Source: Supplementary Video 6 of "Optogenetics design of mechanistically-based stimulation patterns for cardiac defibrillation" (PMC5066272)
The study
The authors build a macroscope that maps action potential propagation in whole, isolated, perfused mouse hearts while a scanned 473 nm laser activates Channelrhodopsin2 (ChR2) in chosen patterns on the surface. They use it to study ventricular tachycardia and ways to interrupt it.

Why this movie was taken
It belongs to a set of four (Videos 6–9) characterising the heart's response to different light patterns before they are used against tachycardia: single point, single line, triple line and whole left ventricle. From the order, this is probably the single point; the file's caption does not say. The heart expresses ChR2(H134R)-tdTomato in cardiac muscle, is loaded with the red-shifted voltage dye di-4-ANBDQPQ, and its contraction is blocked with blebbistatin. Colour shows fractional fluorescence change (ΔF/F0): red is electrical activation, cyan is baseline. There was no spatial or temporal averaging. One panel, 100 × 100 pixels, about 0.1 mm per pixel; 2,000 frames per second, printed clock 0.0 to 74.5 ms.

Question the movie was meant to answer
Where and when does electrical activation appear across the heart surface with this light pattern, and how does it spread, if at all?

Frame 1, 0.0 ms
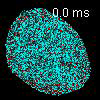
The ventricular muscle of this perfused mouse heart is at rest, in diastole, with its myocytes presumably near their negative resting potential. The voltage dye reads baseline over the whole visible surface, and the scattered single-pixel activations form no connected patch. They are best read as noise in unaveraged data, heavier along parts of the rim.

Ventricular myocytes are excitable cells joined end to end and side to side by gap junctions. In a normal beat, the His-Purkinje network delivers the impulse to the inner wall, and it then breaks through to the surface at several places almost together. Once a cell reaches threshold, its fast sodium channels open, and the current passed to its neighbours carries the action potential onward. In mouse ventricle this typically runs at around half a millimetre per millisecond, so a wave from one site should cross this roughly 8 mm surface in some 15 to 20 ms.

Here, blue light is to replace the natural trigger by opening ChR2, a cation channel that depolarises the lit myocytes. If only a point is lit, as is probable, those cells must supply enough current to excite their unlit, resting neighbours. The test is whether activation stays local or becomes a propagating wave. Blebbistatin uncouples contraction from this electrical activity, keeping the surface still.

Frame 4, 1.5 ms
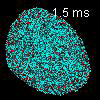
The ventricle is still in diastole, with no wavefront on its visible surface. Between 0.0 and 1.5 ms the isolated activated pixels change places from one half-millisecond sample to the next and never gather into a patch. A cardiac action potential, once fired, holds its myocytes depolarised for many milliseconds, so signals this brief and solitary support the noise reading. At the usual mouse conduction velocity, a wave launched at the start would already have spread about 0.7 mm, or seven pixels, from its origin.

The movie does not mark the light pulse, so the quiet has two possible explanations. The laser may not yet be on, or ChR2 may already be passing inward current without having brought the lit cells to threshold. In a small lit spot, that charging is probably slowed because gap junctions drain current into resting neighbours. A small subthreshold depolarisation would be lost in this noise.

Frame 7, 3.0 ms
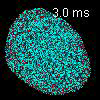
The ventricle is still at rest, with no visible surface region of the muscle having fired by 3.0 ms. At 2.5 ms activated pixels thicken loosely on the side of the ventricle to the right of its centre, but they never join up and are gone half a millisecond later. Real excitation would not vanish so fast: sodium-channel opening is regenerative, so myocytes that fire stay depolarised for several milliseconds and recruit their neighbours. This scatter is therefore best read as noise.

The continued quiet still does not show whether the light is on. ChR2 itself opens within about a millisecond or two of bright illumination, but in other optogenetic pacing work the lit myocytes often need several milliseconds of inward current to charge their membranes to threshold. A subthreshold phase is therefore still possible, but nothing here shows one.

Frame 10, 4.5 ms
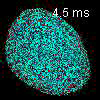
The ventricle is still in diastole at 4.5 ms, and no part of the visible muscle has fired. Activated pixels keep changing places every half millisecond. The small cluster near the lower right edge of the ventricle at 4.5 ms was not there at 4.0 ms, so it counts as excitation only if it persists and grows.

This sustained quiet does say something about the rhythm. In a re-entrant tachycardia a wave circulates continuously, so some myocytes are always depolarised, and a front moving at the usual speed would have covered about 2 mm by now. A surface at baseline throughout argues against such a circuit here, although one on the far side could be missed. The muscle has therefore probably recovered from its last beat, with its sodium channels available again, which would leave it ready to carry a wave if the light brings cells to threshold.

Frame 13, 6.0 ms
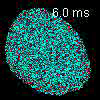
The ventricle remains in diastole at 6.0 ms, and no group of myocytes has launched a wave. The small cluster near the lower right edge at 4.5 ms did not persist or grow, so it was not excitation.

Activated pixels recur at nearly the same place on the left flank from 5.0 to 6.0 ms, but they stay within about four pixels across, and the flank's average level does not rise beyond its usual scatter. Had cells there fired at 5.0 ms, their wave should by now cover a patch about 1 mm, or ten pixels, wide. Noise is the likelier reading, although this movie cannot exclude a weak local depolarisation.

At 6.0 ms activated pixels become more numerous over much of the surface at once, while the surface's average level is unchanged. Conduction through gap junctions would instead show an origin and an advancing edge, so this is greater pixel contrast rather than depolarisation. If the light is on, the lit cells have not yet excited enough connected muscle to overcome the current drawn off by resting neighbours.

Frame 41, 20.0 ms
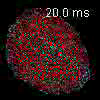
A propagating action potential has now swept almost the whole visible ventricle from one central focus. The central muscle begins to depolarise at about 10.0 ms, is half activated by 11.5 ms and nearly full by 13.0 ms. The activated patch measures about 2.5 by 3.3 mm at 12.0 ms and 3.9 by 5.5 mm at 14.0 ms, then reaches the left flank at about 16 ms and most of the surface by 18 ms. Myocytes at the lower right are last: they are still at rest at 18.0 ms, and by 20.0 ms only a strip at that rim is still rising.

Spread outward from one region fits cell-to-cell conduction: fired cells pass current through gap junctions, opening sodium channels in resting neighbours. The front runs at roughly 0.5 mm/ms toward the upper and left margins and slower, perhaps 0.3 to 0.4 mm/ms, toward the lower right. Faster conduction along the fibres would explain the elongated patch, although blocky compression blurs the front. Light at a central point would explain the origin, but a short line or a natural breakthrough is not excluded.

Central muscle stays activated behind the front, as expected of a sustained action potential. The baseline pixels speckling it also fill late-firing areas, so they are not evidence of repolarisation.

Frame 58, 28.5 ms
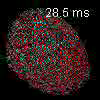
The wave has finished crossing the visible ventricle, and the earlier-activated muscle is now probably starting to repolarise. The late strip at the lower right is fully activated by about 22.5 ms. From about 25 ms the surface as a whole loses signal slowly, keeping close to nine-tenths of its peak at 28.5 ms. The centre, upper and left muscle has lost about 15 to 25%, and the right and lower right less than 10%. Pixel noise and a compression refresh at 24 ms prevent a repolarisation front from being read.

The last muscle to fire therefore holds its signal longest, but the centre, which fired first, is not ahead of the upper and left muscle. Each myocyte should run its own action potential after the front passes, and coupling evens out recovery between neighbours. In mouse ventricle, sodium channels inactivate within a few milliseconds, then large, fast potassium currents (Ito and IKur) pull the membrane down early, leaving little plateau.

No new advancing edge appears. Much of the muscle is still depolarised, and so probably refractory, which would block immediate re-excitation.

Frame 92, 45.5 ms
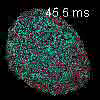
The ventricle is about halfway through repolarising. One action potential has risen, and the surface keeps roughly 60% of its peak signal at 39.5 ms and slightly under half at 45.5 ms. The centre, upper and left muscle is furthest back, near 40% at 45.5 ms, while the right and lower right, which fired last, keep 50 to 60%.

Recovery only partly repeats the activation order. The centre fired about 3 to 5 ms before the upper and left muscle, yet all three reach half signal at about the same time, near 42 ms, so the early-firing cells seem to stay depolarised a little longer. In rat ventricle, early-activated muscle has longer action potentials because current between coupled cells evens out recovery (PMC3792354). That may apply here, though noise and compression leave local timing uncertain.

At the centre, half recovery comes some 30 ms after firing. The inward rectifier IK1 should complete the return to rest. No second wave appears, so this looks like one propagated response, without re-entry so far. No lasting central patch marks continuing ChR2 current: the light has probably ended, or coupled neighbours hold a small lit spot near rest.

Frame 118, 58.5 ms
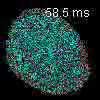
The ventricle is nearing diastole at 58.5 ms but has not fully returned: the surface as a whole still holds about 30% of its peak signal. The centre, upper and left muscle is down to about 20 to 25%, and the late-firing right and lower right to about a third. The decay is smooth and slow, as expected if myocytes are in the late phase of repolarisation, with IK1 drawing them toward rest. A high dose of blebbistatin can itself lengthen mouse repolarisation (PMC10196067), which could contribute if much was used.

A surge of activated pixels at 54.0 ms covered the whole surface and was gone by 55.0 ms. It coincides with a compression refresh and is no second beat; the one at 6.0 ms was the same effect.

No new front has entered the recovering muscle. The wave probably died out because the tissue behind it was still refractory when it ran out of resting muscle to excite. Isolated ChR2 mouse hearts in similar work beat about every 220 ms (PMC9054908), so a natural beat need not fall within this window.

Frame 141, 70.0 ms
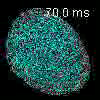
The ventricle continues its slow approach to diastole, with no joined patch or advancing edge. At 70.0 ms the surface keeps about 20% of its peak signal, and the lower right a little more, about a quarter. The excess on that late-firing side fits its later recovery, although a slow drift of the dye baseline could also leave such a tail. The surge at 66.0 ms covers the whole surface and is gone by 67.0 ms, so it is another compression refresh.

About 58 ms have passed since the central muscle fired, and about 50 ms since the lower right did. In one study of paced mouse hearts, premature beats captured the left ventricle in fewer hearts as the interval fell below 80 ms, and none is listed at 60 ms (PMC3106008). Much of this surface could therefore still be refractory. The silence fits either that or the absence of a new trigger, and the movie cannot separate them. The response still looks like one propagated beat without re-entry.

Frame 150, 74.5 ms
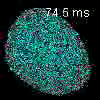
The ventricle is almost back in diastole at the end of the recording, with about 15% of its peak signal left and no joined patch or advancing edge. The membrane is probably near the potential that IK1 holds, though a slow tail persists and this movie cannot tell late repolarisation from baseline drift. The scattered activated pixels at 72.0 ms are gone by 73.0 ms, far too brief for an action potential. They fit the same 6 ms rhythm of compression refreshes as the earlier surges.

Taken together, the movie shows activation appearing centrally, spreading to nearly the whole visible ventricle, and decaying slowly without a second wave. Conduction through resting, coupled muscle explains this best, with ChR2 probably supplying only the trigger. The unmarked light pulse means that a natural beat, or a line rather than a point, cannot be excluded.

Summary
Ventricular myocytes fire when sodium channels reach threshold, and gap-junction current then recruits their neighbours. ChR2 can supply the first push; blebbistatin stops the muscle moving in response.

The visible ventricle stayed in diastole for about the first 10 ms. Central muscle then began to depolarise at about 10.0 ms and was half activated by 11.5 ms. The front reached muscle 3 mm away, toward the upper edge, at about 15 to 16 ms, and the left flank at about 16 ms. That is roughly 0.5 mm/ms, faster than the 0.33 mm/ms along and 0.20 mm/ms across the fibres measured in one study of mouse left ventricle (PMC3106008). Most of the surface was activated by about 18 ms, and the lower right rim by about 22 ms.

Signal then fell slowly from about 25 ms, probably as potassium currents repolarised the myocytes. About half remained near 45 ms, 30% near 58 ms and 15% at 74.5 ms. No second wave came. Whole-surface surges, as at 54.0 and 66.0 ms, matched compression refreshes.

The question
Activation first becomes visible in the centre at about 10 ms and spreads outward over nearly the whole visible ventricle by about 20 to 22 ms. The movie answers where and how it spreads fairly clearly: the activated patch grows from about 2.5 by 3.3 mm at 12.0 ms to 3.9 by 5.5 mm at 14.0 ms. A travelling front means that conduction, not simultaneous illumination, carried activation outward.

It answers only partly how this relates to light. The pulse and lit area are unmarked. A single central focus suits a point, but a short line remains possible. In the companion recordings excitation starts elsewhere: one site near the lower left margin (Video 7), three sites (Video 8) and a broad band above the centre (Video 9). That is expected if light sets the origin, although the compact start in Video 7 does not look like a line, so the order of patterns is unconfirmed. Natural first breakthrough in the mouse left ventricle is usually apical but sits higher in some hearts (PMC7957598), so a natural beat is not excluded.

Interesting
1. Conduction seems slower toward the lower right. At 18.0 ms, a freshly coded frame, muscle beyond about 2.6 mm from the centre in that direction was still largely at rest, while the front had passed 3.5 mm toward the upper and left margins. Fibre direction or the curved rim could explain it. Confidence is moderate. Pacing from several sites and mapping uncompressed data would test this.

2. Recovery only partly follows firing order. The late-firing right side recovers last, near 50 ms at half signal, but the centre, upper and left muscle recover together near 42 ms although the centre fired 3 to 5 ms earlier. Coupled cells may be evening out recovery, as in rat ventricle (PMC3792354), or ChR2 current may have prolonged the centre slightly. Confidence is low for local durations, because the data are noisy and the colour scale is only an approximate measure of voltage. Averaging repeated beats, with and without light, would give action potential duration maps.

3. About 10 ms of quiet precede activation, against about 7.5 ms in Video 7 and 2 to 3 ms in Videos 8 and 9, where excitation starts over more muscle. If light began at the same clock time in all, a small lit area would need longest to reach threshold while neighbours drain its current. Confidence is low without a light marker. Recording the laser trigger while varying intensity and spot size should shorten the delay if this is right.

